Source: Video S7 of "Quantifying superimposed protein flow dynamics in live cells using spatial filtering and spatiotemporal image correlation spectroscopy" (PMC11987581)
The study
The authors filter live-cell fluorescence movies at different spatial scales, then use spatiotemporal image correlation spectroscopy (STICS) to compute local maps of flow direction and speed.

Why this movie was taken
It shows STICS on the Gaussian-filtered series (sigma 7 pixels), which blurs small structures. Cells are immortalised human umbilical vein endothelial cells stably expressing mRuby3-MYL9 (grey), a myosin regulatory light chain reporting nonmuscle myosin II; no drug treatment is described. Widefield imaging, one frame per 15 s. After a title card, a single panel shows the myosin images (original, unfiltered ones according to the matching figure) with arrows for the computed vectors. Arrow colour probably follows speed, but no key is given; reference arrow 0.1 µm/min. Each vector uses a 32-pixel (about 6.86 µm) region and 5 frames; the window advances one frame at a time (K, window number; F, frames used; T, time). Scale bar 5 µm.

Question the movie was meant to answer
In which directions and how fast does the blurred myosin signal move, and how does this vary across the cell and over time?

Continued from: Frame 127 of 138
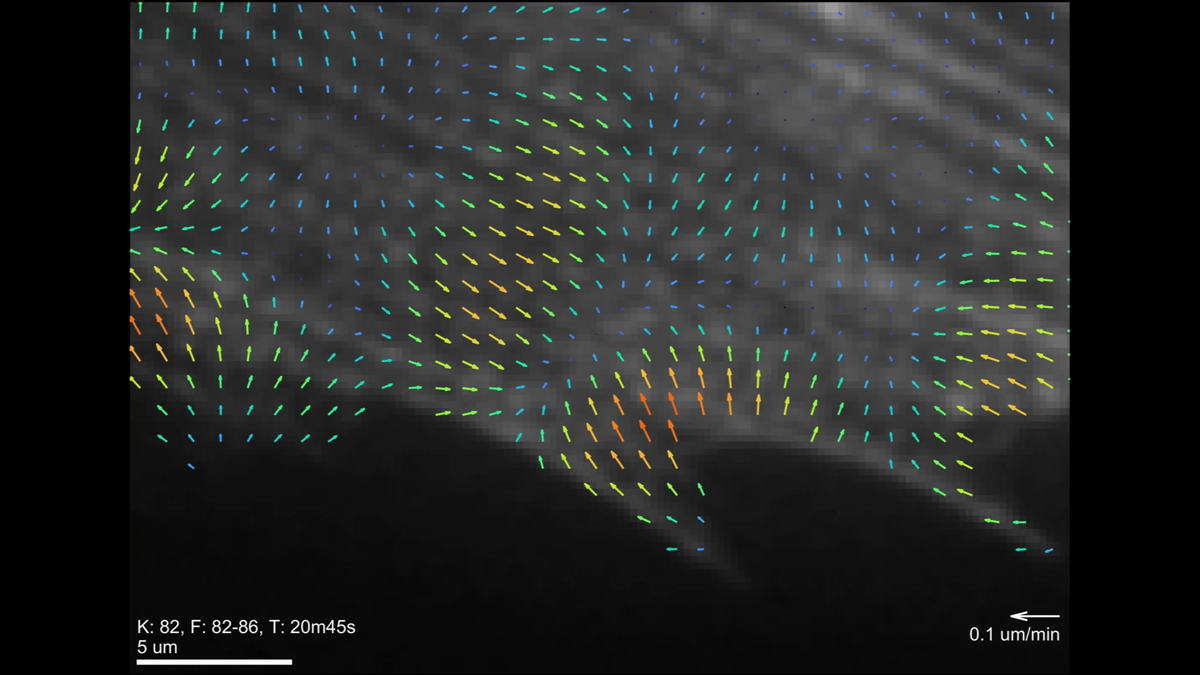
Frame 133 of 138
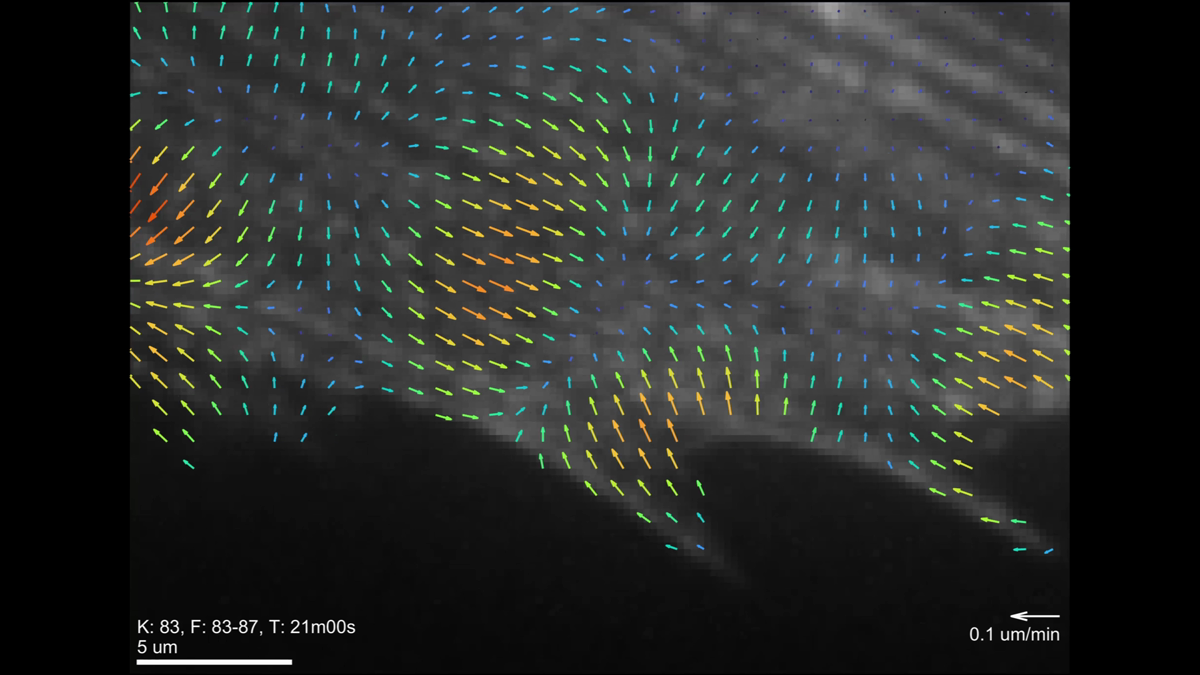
The cell's flank lobe keeps withdrawing while its contractile interior stays put. Within 15 s the lobe shrinks from about 9.9 to 8.8 µm². Behind it, edgeward drift beside the image border, already present in the previous window, quickens from about 0.04 to 0.06 µm/min and meets the inward stream from the margin, which turns more parallel to the edge. The two join near the bright myosin patch and continue out of view. A contractile region there could draw in network from both sides, but the patch shows no clear build-up, and uneven fading of myosin around it could produce the same convergence.

The stream toward the protrusion base persists and quickens from about 0.045 to 0.055 µm/min, leaving a slow, diverging zone behind it. This could reflect network stretched between separate pulls, or uneven myosin turnover.

Inward flow in the protrusion holds its speed, and the concave arc edges in by a few hundredths of a micrometre. The thick bundles do not move measurably sideways, consistent with a balanced, held network for now.

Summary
Nonmuscle myosin II pulls on actin, adhesions resist, and protruding membrane pushes the other way, so parts of one endothelial cell can move differently. From 17 to 19 min the thick bundles and the mottled interior slid inward together, sideways to the bundles, by about 0.35–0.4 µm (near 0.2 µm/min). The concave arc retreated with them, by about 0.45 µm on average. Both stopped at about 19 min; the arc then resumed slowly, retreating about 0.1 µm by 21 min. The pointed protrusion thinned by 1–2 µm on the side facing the arc.

The opposite flank did the reverse. A dim lobe spread beyond its margin, from about 2 to 12 µm² between 17 and 19.5 min, then withdrew to about 9 µm² by 21 min, while the myosin-rich patch behind it lost about a quarter of its brightness.

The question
The movie answers partly. Blurred myosin signal moves inward at the protrusion and concave edge at about 0.02–0.05 µm/min, a direction that agrees with edge retreat. Flank flow reaches about 0.1 µm/min and turns from edgeward (61, 85) through parallel (103) to inward (109), following the lobe's growth, stall and withdrawal. Flow varies by region and within 15–60 s.

Speeds are the weak part. Edges and bundles moved several times faster than the nearby vectors. The blur also nearly erases bundles 1.6 µm apart, so their tiny vectors do not mean they are still. On the flank, slow brightness change over an unmoving texture is enough to reproduce vectors of similar size, and single frames weigh heavily.

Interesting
1. Bundles and interior slide inward together, then stop with the concave arc. The parallel outer margin moves only 0.1–0.15 µm, so sample drift explains at most a minor part. Motion: confident; cause: probably contraction, since fibres in HUVEC drift inward at about 0.1 µm/min [PMC4320108]. Repeat with traction microscopy, labelled paxillin and ROCK inhibition.

2. The flank protrudes while the rest contracts, and the edgeward stream is probably the signature of that lobe rather than outward myosin transport; bright spots in the patch drift along the margin and slightly inward instead. Lobe: fairly confident; whether it is a lamellipodium, ruffle or bleb: unknown. Add membrane and actin markers, and Rac and Rho sensors; in similar HUVEC, Rho is absent in protrusions and active in retractions [PMC11378911].

3. The patch fades by about a quarter while the bundles do not, so bleaching alone is unlikely. Myosin loss is plausible; thickness and focus remain alternatives. Use TIRF with a volume marker, plus photoactivation of tagged myosin.

